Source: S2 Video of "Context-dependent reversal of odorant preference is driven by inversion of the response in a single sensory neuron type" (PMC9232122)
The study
The authors ask how the odour background affects the way C. elegans responds to individual odorants, using behavioural assays, mutants and calcium imaging of the olfactory neuron pair AWC and the nociceptive neuron ASH.

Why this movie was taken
It shows example recordings of AWC with and without a constant background odour. Wild-type adult worms express the calcium sensor GCaMP3 in AWC (odr-1p::GCaMP3; greyscale, brighter when calcium rises) and are held in a microfluidic chip, with tetramisole to keep them still. Left, labelled HEX: a 30 s pulse of 10⁻⁴ hexanol in control buffer. Right, labelled HEX/sIAA: the same pulse with isoamyl alcohol (10⁻⁴) present throughout. The caption says 'HEX onset' marks the pulse. The general protocol is 30 s buffer, 30 s odour, 30 s buffer, recorded at 4 Hz with a 40× objective; playback is 6×. No clock or scale bar is visible in the frames supplied. It is unclear whether both panels show the same individual.

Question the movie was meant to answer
Does AWC fluorescence change during the hexanol pulse or after it ends, in which direction, and does this differ between the two panels?

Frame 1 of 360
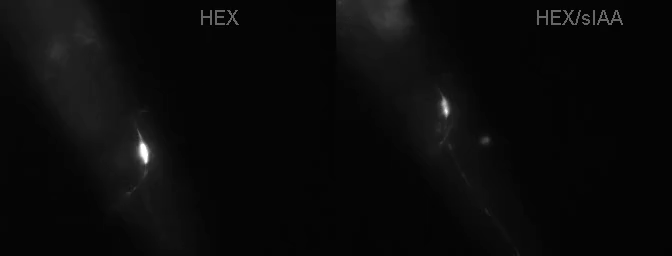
AWC is one of the worm's main olfactory neuron pairs. Its dendrite ends in a sensory cilium at the nose, and its axon joins the nerve ring, where it releases glutamate onto interneurons that control turning. From other work, AWC is an "odour-off" cell: without odour, cGMP keeps the TAX-2/TAX-4 channels partly open and calcium at a tonic level. Attractive odours act through G-protein-coupled receptors to lower cGMP, so calcium falls, then rebounds when odour is removed. AWC also senses isoamyl alcohol, so a constant background could adapt or occupy part of this pathway. The experiment asks whether AWC's hexanol response then keeps its size and direction.

By the general protocol, both neurons should now be in their pre-pulse baseline, one in buffer and the other already bathed in isoamyl alcohol; no onset mark is shown. GCaMP3 fills each soma and, faintly, its processes. In the HEX/sIAA worm a long, thin process, probably the dendrite, runs along the narrowing head, presumably toward the nose. The HEX soma is brighter, but expression and focus also set GCaMP3 brightness, so this does not show higher resting calcium. Each cell must be judged against its own baseline, and near-saturation could hide rises in the HEX soma.

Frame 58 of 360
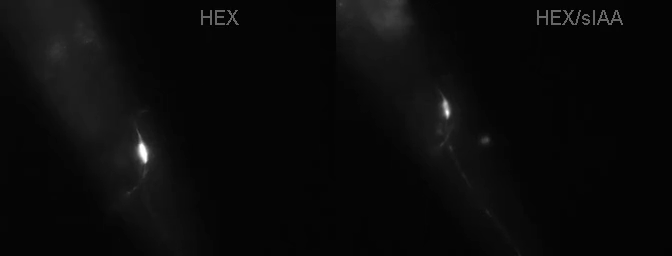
Both AWC neurons rest at a nearly steady calcium level, with no clear spontaneous transient. In the HEX/sIAA neuron, GCaMP3 in soma and processes stays flat to within a few percent although the cell creeps slightly in its trap. In the HEX neuron, the soma and the process leaving it fade slowly together, by roughly 5 to 10%. No onset mark has appeared. If the 360 frames are the full 90 s at 4 Hz, this is about 14 s in, roughly halfway through the pre-pulse buffer.

The HEX fade is probably bleaching or a small focus change rather than signalling; later imaging of AWC by a similar protocol corrects for bleaching (PMC12324235). Otherwise both cells fit a resting state in which calcium entry and removal balance, with tonic cGMP-gated current probably supplying the entry in the HEX worm. The HEX/sIAA neuron is not visibly still responding to the arrival of isoamyl alcohol; it has probably settled into a steady state in that odour. Flatness alone cannot tell whether its receptors, cGMP or channels have adapted, so the hexanol pulse is the real test.

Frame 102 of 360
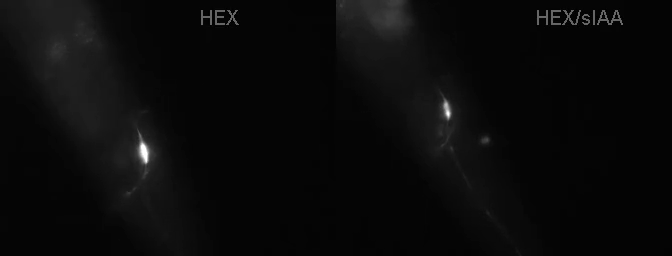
Both AWC neurons remain essentially at rest, with calcium entry and removal close to balance. The HEX/sIAA neuron stays flat. In the HEX worm the slow fade levels off, and at the end of the interval GCaMP3 brightens slightly, by a few percent in the soma and by about a fifth along the curved process, most at its far end. No onset mark has appeared, and on the assumed 4 Hz timing this is about 25 s in, a few seconds before hexanol should arrive.

The small HEX brightening could be a spontaneous calcium fluctuation, since AWC has a tonic calcium level that can wander, but the process steps up within one frame, so a slight focus change or a video refresh is equally possible. It cannot be an odour response. The long flat stretch strengthens the case that the HEX/sIAA neuron is in steady state with its background odour, though it cannot show whether that state is adapted or held down. Slow drift in HEX is too small to pass for a large odour response. An abrupt fall at onset would fit the inhibition known for attractive odours in AWC, whereas a rise would mean that hexanol is driving calcium entry.

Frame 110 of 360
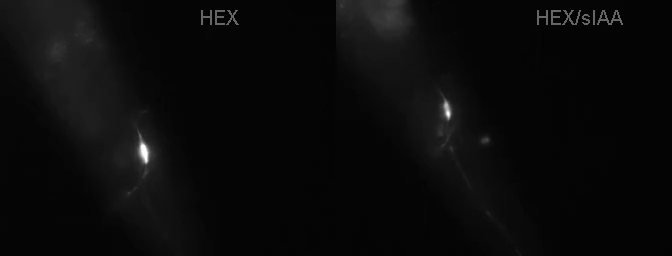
The HEX AWC neuron returns to its resting level after its small brightening, and neither neuron is responding to odour yet. GCaMP3 in the curved process leaving the HEX soma fades by about 15%, and the soma by a percent or two, which brings both back to where they were before that brightening. The whole episode lasts about 2 to 3 s. The HEX/sIAA soma and its long process hold close to baseline.

No onset mark has appeared, and on the assumed 4 Hz timing this is about 27 s in, just before hexanol is due. The fading is therefore not odour inhibition: it is the end of a spontaneous fluctuation in calcium or of a small focus change, and its size sets how much change in this process can be trusted. If hexanol closes the cGMP-gated channels, the loss of calcium should persist and deepen well below this resting level, and should show in the dim processes as well as at the soma's edges.

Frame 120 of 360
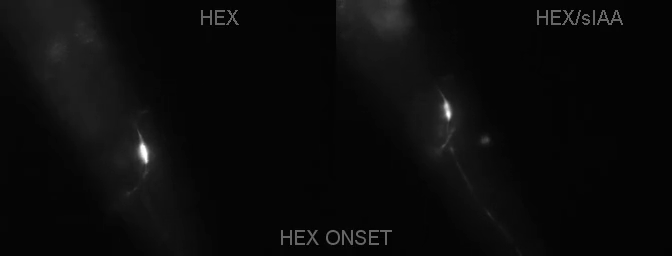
Hexanol is now being delivered, and the two AWC neurons begin moving in opposite directions. The onset mark appears at frame 120, which is 30 s at 4 Hz and supports the assumed timing. In the HEX/sIAA neuron, calcium starts to rise in that very frame: GCaMP3 brightens by about half in the curved process near the soma, by about 40% along the long, presumably dendritic process, and by about 15% in the soma, which is hardly saturated and can show it. In the HEX neuron, the process leaving the soma dims by about a tenth and the soma by a percent or two.

The HEX dimming would fit hexanol closing cGMP-gated channels, as attractive odours do in AWC, but it is still within the fluctuations seen before the pulse. The rise in isoamyl alcohol is far outside them and means net calcium entry, perhaps because hexanol now raises cGMP instead of lowering it. A single abrupt frame could still include a video refresh, so the next seconds must show whether both changes persist.

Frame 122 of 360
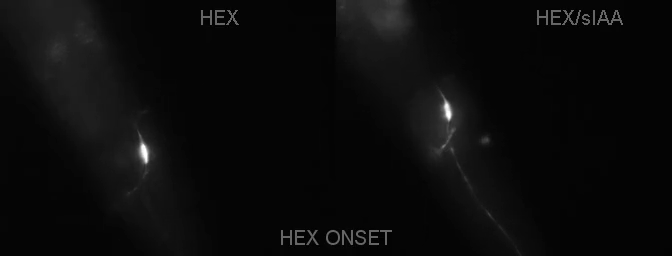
AWC in the isoamyl alcohol background is being excited by hexanol: calcium climbs over two successive frames, about half a second at 4 Hz. GCaMP3 strengthens along the long, presumably dendritic process, along the curved process, probably the axon, and in the soma, whose bright area broadens. The processes have already gained roughly 40% of what would double or more their starting signal. The small spot beside the neuron keeps its brightness, so a change in illumination is unlikely, and the steady build-up makes a single video refresh a poor explanation.

Soma and processes rise almost together, too fast to show where calcium first enters. Probably cGMP-gated current in the cilium depolarises the cell and voltage-gated calcium channels carry the signal through it, though these frames do not test that. A large, round, evenly lit glow also appears behind the neuron. It is probably a second labelled cell far out of focus, perhaps the opposite AWC, responding in the same direction, although scattered light from this soma could add to it.

In the HEX neuron the soma dims by a further 4 to 5% and its saturated core shrinks. This fits inhibition but remains small. The opposite directions now look more credible, chiefly because of the rise.

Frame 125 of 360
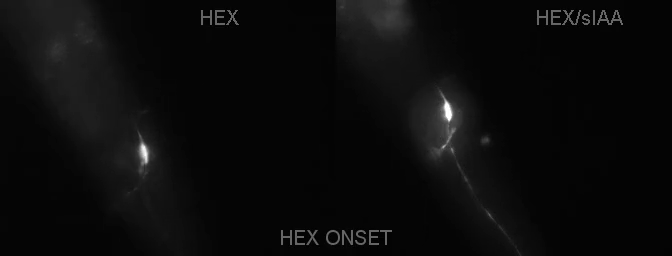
Hexanol keeps driving calcium up in the AWC neuron bathed in isoamyl alcohol, about 1.25 s after onset at 4 Hz. GCaMP3 gains by about half again along the curved process, its diffuse end and the short process on the far side of the soma, while the spot beside the cell stays constant. The long, presumably dendritic process brightens slightly less. Saturation now spreads across the soma centre and hides the true size of its rise, so the processes are the better guide. The round glow behind the cell strengthens too, consistent with a second, out-of-focus labelled neuron rising in step. Continued net calcium entry across the cell probably reflects sustained depolarisation opening voltage-gated channels.

In the HEX neuron, the fall in the soma deepens: its bright core loses its saturation and its total signal is over a tenth below the level before the pulse, more than any earlier fluctuation, while the process beyond stays faint. This strengthens the case for inhibition, probably by loss of cGMP-gated current. However, the soma's outline also changes abruptly and softens, so a small movement or focus shift could contribute. The fall therefore remains less certain than the rise.

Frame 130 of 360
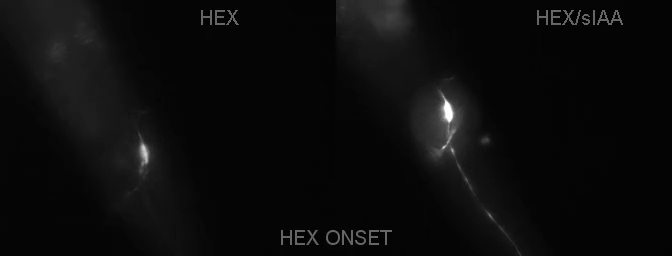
The two AWC neurons are now clearly diverging in response to the same odour, about 2.5 s after onset at 4 Hz. In the HEX neuron calcium keeps falling: GCaMP3 in the soma loses its saturated core over successive frames while the outline and position hardly change. That makes the focus shift I raised earlier a weaker explanation and firms up inhibition, which fits hexanol lowering cGMP and closing TAX-2/TAX-4 channels while pumps keep clearing calcium.

In isoamyl alcohol calcium is still rising. The long, presumably dendritic process, which had lagged, now strengthens along its visible length, and a fine process beyond the soma emerges from the background. The neighbouring spot stays constant. Much of the gain seems to come early in this interval, so entry may be nearing balance with removal, though the saturated soma cannot show this. The background has therefore reversed the sign of the response in these recordings, not merely weakened it; where the reversal arises remains untested here.

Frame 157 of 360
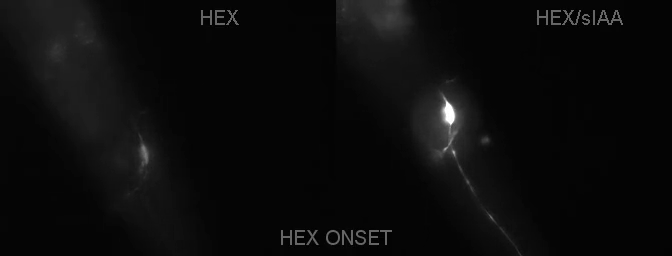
Hexanol now holds the two AWC neurons in opposite states, about 9 s into the pulse. In the HEX neuron, calcium falls further: the whole soma dims to about half its pre-pulse brightness along with its nearby processes, faster in the first half of the interval and more slowly towards its end. Soma shape and the surrounding tissue glow barely change, and the earlier drift was far smaller and slower, so defocus or bleaching is unlikely. The slowing suggests that clearance is approaching a new, lower balance with the reduced entry, as expected if most cGMP-gated current is shut while odour persists.

In isoamyl alcohol, the soma stays strongly elevated, and its saturated area is broader than before. The curved and long processes, however, peak about 3 s into the pulse and then lose roughly a fifth to nearly a third of their gain, while the neighbouring spot stays steady. The round glow behind the cell also passes its peak, which a saturated soma could not reveal for itself. Thin processes probably clear calcium sooner because of their high surface-to-volume ratio, so their decline may mean entry is easing while the soma lags. A slight focus change could contribute. The excitation is thus sustained, not a brief onset transient.

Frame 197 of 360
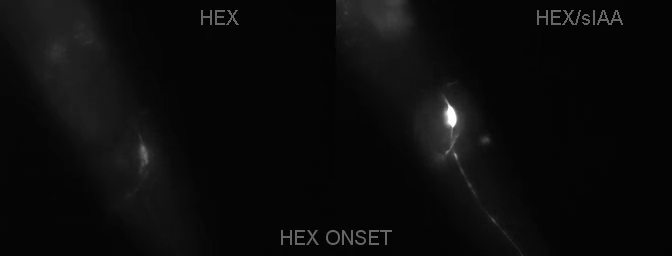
The excitation of AWC in isoamyl alcohol is now slowly relaxing although hexanol is still present, about 19 s into the pulse on 4 Hz timing. GCaMP3 fades gradually along the curved process, its diffuse end and the long, presumably dendritic process. The glow around the soma thins too, while the neighbouring spot holds steady. This makes the small decline I noted earlier more likely to be real, though the cell shifts slightly and focus may contribute. The saturated soma core shrinks only a little, so its true decay is hidden. Calcium removal now probably outpaces entry, perhaps because receptor signalling desensitises or voltage-gated channels inactivate; the movie cannot separate these.

In the HEX neuron, calcium stays low: the soma and its process dim only marginally further, with no recovery. Inhibition is therefore near a floor and shows no adaptation so far. The key test there is odour removal, when reopening channels should bring a rebound.

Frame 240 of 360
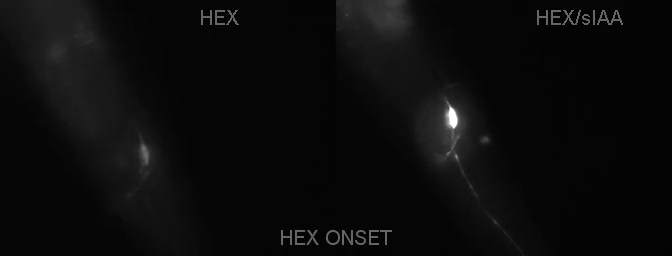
Both AWC neurons keep opposite responses to the very end of the hexanol pulse, which should be 30 s old on 4 Hz timing, though the mark is still displayed. In isoamyl alcohol, calcium goes on relaxing slowly: GCaMP3 fades a little along the curved and the long, presumably dendritic processes, with no abrupt step, while the spot beside the cell holds nearly steady. The soma remains saturated, so the depth of its decay is hidden. The smooth decline fits gradual desensitisation or channel inactivation rather than loss of the odour, though slight movement or bleaching could add to it.

In the HEX neuron, calcium stays at its floor for almost the whole interval, so inhibition has lasted the pulse without visible adaptation. Only in the last three frames does the curved process below the soma gain, by about a third of its very low signal, with the soma up by about 2%. This could be the first sign of recovery if odour begins to wash out just before the mark goes, or blending of neighbouring frames in the video; three frames cannot decide. Removal should reopen the cGMP-gated channels in HEX, and show whether the excited cell simply falls back.

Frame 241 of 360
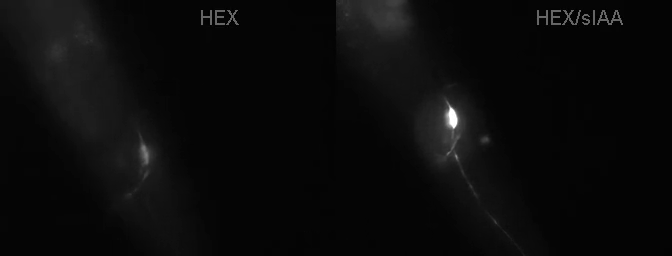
Hexanol has now been removed, and the AWC neuron in plain buffer begins its odour-off rebound. The onset mark is gone, 30 s after it appeared on 4 Hz timing, and within that single frame (0.25 s) GCaMP3 brightens by more than half along the curved process below the HEX soma, probably the axon, out to its far end. The soma gains less, under a tenth. The faint gain of the last three frames leads straight into this, so it was probably the foot of the same rise.

Loss of odour should let cGMP recover and TAX-2/TAX-4 channels reopen, depolarising the cell. A thin process would show the resulting calcium entry sooner than the soma because of its small volume. One frame could still include a video refresh, so the rise must persist and build in the soma.

In isoamyl alcohol, the neuron may be starting to fall: the saturated area of the soma shrinks by a few percent and the processes dip by about as much, slightly more than they had been varying. A quarter-second is too short to judge how it responds to removal.

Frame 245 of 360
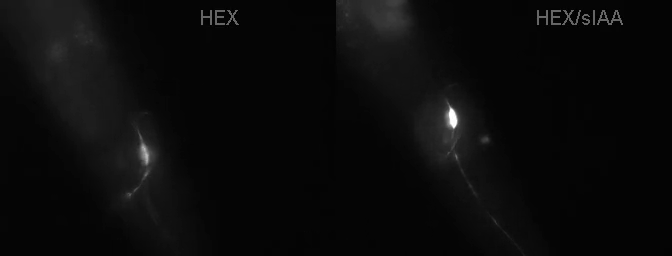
AWC in plain buffer is now in its odour-off rebound, about 1.25 s after hexanol removal. GCaMP3 climbs over successive frames along the curved process, probably the axon, most strongly at its far end, and already reaches about twice its level before the pulse. The soma follows steadily and recovers about half of what it lost, and a faint long process, probably the dendrite, emerges from the background. Persistence and spread through the cell make a single video refresh unlikely. The rise probably reflects cGMP-gated channels reopening and depolarisation recruiting voltage-gated calcium channels. The dendrite appearing last does not mean calcium enters there last, because it is dim and may lie out of focus.

In isoamyl alcohol, removal does the opposite: within about a second GCaMP3 along the curved process loses some 70% of its remaining elevation, far faster than its slow decline during the pulse. The long process loses about a third, and the saturated area of the soma shrinks by about as much, so the cell body is falling too. The round glow behind the cell thins later and more slowly than the curved process. Loss of hexanol has thus probably withdrawn the excitatory drive, letting removal exceed entry. The reversal now appears to extend to odour offset.

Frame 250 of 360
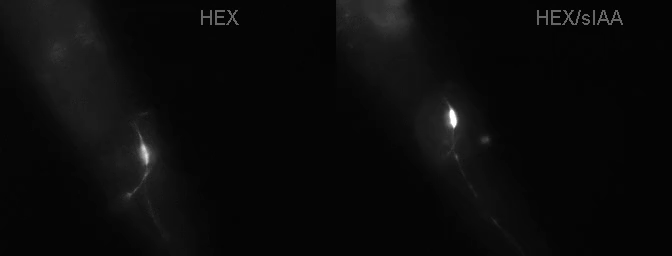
The HEX/sIAA neuron keeps losing calcium about 2.5 s after hexanol removal. GCaMP3 in the curved process is already back at its level before the pulse, and the far part of the long, presumably dendritic process is nearly so, falling gradually over successive frames. The soma goes on dimming and its bright area narrows slightly, while the neighbouring spot stays steady. Removal by pumps and exchangers probably still exceeds entry now that hexanol's excitatory drive is gone. The soma's saturated centre cannot show its true decay, but it is clearly still above its isoamyl alcohol baseline.

In the HEX neuron, the rebound is passing into the soma, whose core brightens steadily, while the curved process, probably the axon, no longer gains and stays on a plateau. A larger-volume soma would be expected to fill and clear more slowly than a thin process. The faint long process, probably the dendrite, keeps gaining frame by frame and brightens by about half over this interval. It also looks abruptly sharper in the last frame, as a video refresh would produce, but the gain precedes that frame and so is probably real calcium entry.

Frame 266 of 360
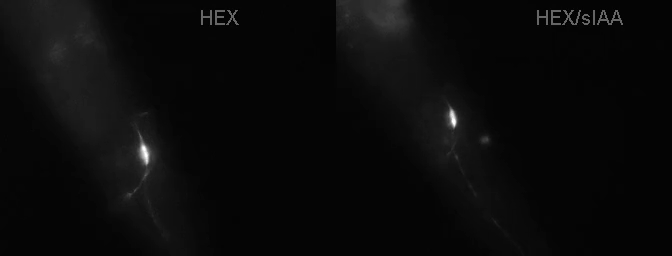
The AWC neuron in isoamyl alcohol is clearing the calcium it gained, and 6.5 s after hexanol removal most of the fall in its soma is complete. The GCaMP3-saturated area narrows steadily to a small core and unsaturated flanks appear, while the long process fades and the surrounding round glow thins. The curved process settles slightly below its level before the pulse. The neighbouring spot changes little and the cell keeps its position, so dimmer illumination or movement is a poor explanation. The soma trails its processes, as expected from its larger volume, and pumps and exchangers probably still outpace entry there. The cell body remains above its pre-pulse level, so whether the whole neuron will undershoot cannot yet be judged.

In the HEX neuron, the rebound is filling the soma: most of the gain comes in the first one or two seconds of the interval, then the total levels off while the bright core still grows a little. The curved process, probably the axon, weakens by about a fifth along its length, whereas the long process holds its new level. That supports a peak in the curved process preceding the soma peak. Continued somatic calcium probably means that reopened cGMP-gated channels still sustain entry, though slow filling of the soma or GCaMP3's own lag could contribute.

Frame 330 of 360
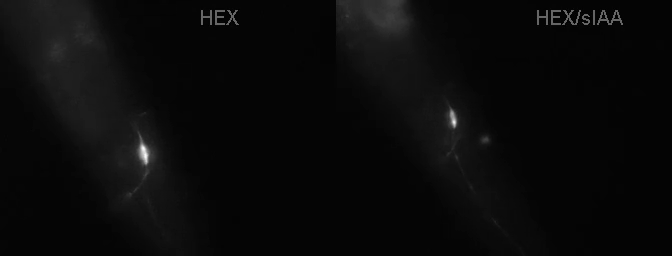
AWC in isoamyl alcohol has settled into a lower, steady calcium state, about 22 s after hexanol removal on 4 Hz timing. Its soma loses the last of its saturation and goes on dimming in the first half of the interval, reaching a plateau about 15 s after removal. That plateau is roughly 13% below the brightness before the pulse. The curved process holds its level or regains slightly, also a little below its starting point, and the long, presumably dendritic process fades slightly and then holds. The neighbouring spot is only about 5% dimmer, so the shortfall may be a real calcium undershoot, although bleaching after half a minute of bright signal and a shift of the cell could account for much of it. Calcium removal has come back into balance with entry, with no second rise to suggest an off response.

In the HEX neuron, the rebound is waning in its processes. GCaMP3 fades gradually by about a quarter along the curved process, probably the axon, which still stays above its level before the pulse, and the long process loses about half its signal. The soma stays bright, peaks early and then dims by a few percent. Depolarisation is probably subsiding as voltage-gated channels close and pumps clear the calcium, with the larger soma lagging. Slight defocus could add to the fading of the finest processes.

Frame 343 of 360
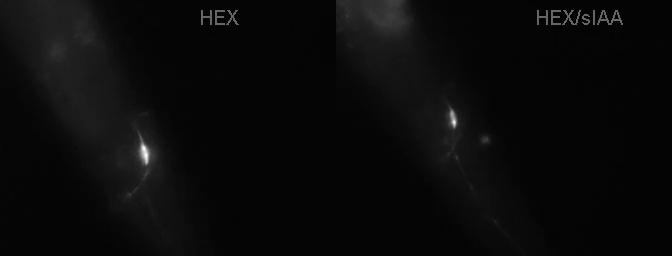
Neither AWC neuron shows a sustained change over this interval, about 25.5 s after hexanol removal. In plain buffer, GCaMP3 in the soma and along the curved process, probably the axon, varies by a few percent in both directions and ends where it began, with the curved process still above its level before the pulse. The faint long process stays near the limit of detection. The rebound has therefore flattened into a slow tail: calcium removal and entry are nearly balanced, probably because reopened cGMP-gated channels still supply some current after the voltage-gated contribution has fallen. Slow somatic clearance alone could also keep the cell body bright.

In isoamyl alcohol, the soma and both processes show no clear change. That neuron has therefore probably reached a new balance of calcium entry and removal, slightly below where it started, still without a delayed off response.

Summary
AWC probably sets its calcium through the balance between entry, driven by cGMP-gated current and voltage-gated channels, and removal by pumps. From other work, attractive odours lower cGMP in AWC. Times assume 4 Hz. For 30 s the HEX/sIAA neuron was flat, while the HEX neuron faded slowly by under a tenth, with one small brightening at about 25 s. Hexanol then pushed them in opposite directions. In plain buffer, GCaMP3 in the soma was halfway down within about 3 s, near its floor by about 39 s and stayed low until removal at 60 s. Calcium then rose in the curved process, probably the axon, to about twice its pre-pulse level within little more than 1 s, and over about 5 s in the soma. The processes waned by about 82 s, while the soma stayed bright. This fits odour inhibition followed by disinhibition. In isoamyl alcohol, calcium rose from the first frame of the pulse in soma and processes alike, peaked in the curved process at about 33 s, and relaxed slowly during the pulse. After removal the curved process was back at baseline within about 2.5 s and the soma settled by about 75 s. The background odour therefore appears to change the sign of AWC's response, by a mechanism this movie does not test. Later work finds that loss of the tax-4 channel subunit abolishes both attraction to hexanol and its avoidance in isoamyl alcohol, so cGMP signalling probably serves both (PMC12324235).

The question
Yes: AWC fluorescence changes during and after the pulse, oppositely in the two panels. In HEX it falls during hexanol (frames 120 to 157) and rises after removal (frames 241 to 266). In HEX/sIAA it rises during hexanol (from frame 120; processes peak near frame 132) and falls after removal (frames 241 to 300), without a visible off response. The movie answers direction and timing clearly for these recordings. It answers amplitude only partly, because saturation clips the HEX/sIAA soma during the response and the HEX soma before it. The HEX soma returns without exceeding its starting level; overshoot is clear only in its thin processes. One example per condition cannot show how general this is, nor whether both panels show one animal.

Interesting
1. In HEX, the curved process rises and wanes before the soma and overshoots its own baseline about twofold. Calcium entry near synaptic sites could make axonal output briefer than somatic calcium suggests. However, the faint long process, probably the dendrite, overshoots too, so small volume, the clipped soma or focus could explain it without local entry. Moderately sure of the timing, unsure of the cause. Test: fast volumetric imaging with an unsaturated, axon-localised sensor and a reference fluorophore.

2. Excitation relaxes during the pulse, whereas inhibition shows no recovery until the last moments before removal. The curved process loses more than half of its peak gain by the end of the pulse. The excitatory route may desensitise, or voltage-gated channels may inactivate; a floor in the sensor could hide changes in the inhibited cell. Moderately sure. Test: longer pulses, with cGMP and voltage sensors, in channel and desensitisation mutants.

3. The excited neuron ends below its starting level: about 13% in the soma, about a tenth in the curved process and a fifth in the far part of the long process, against about 5% in the neighbouring spot. This could be a calcium undershoot or adaptation, but bleaching and a shift of the cell may explain much of it, so I am unsure. Test: ratiometric imaging with longer recovery, buffer-switch controls and repeated pulses.

4. A large, round, out-of-focus glow behind the HEX/sIAA neuron rises with hexanol and falls after removal, slightly out of step with the curved process. It may be the opposite AWC; later work reports that hexanol activates both AWC neurons in isoamyl alcohol (PMC12324235). Scattered light from the bright soma is not excluded. Test: volumetric imaging of both cells.

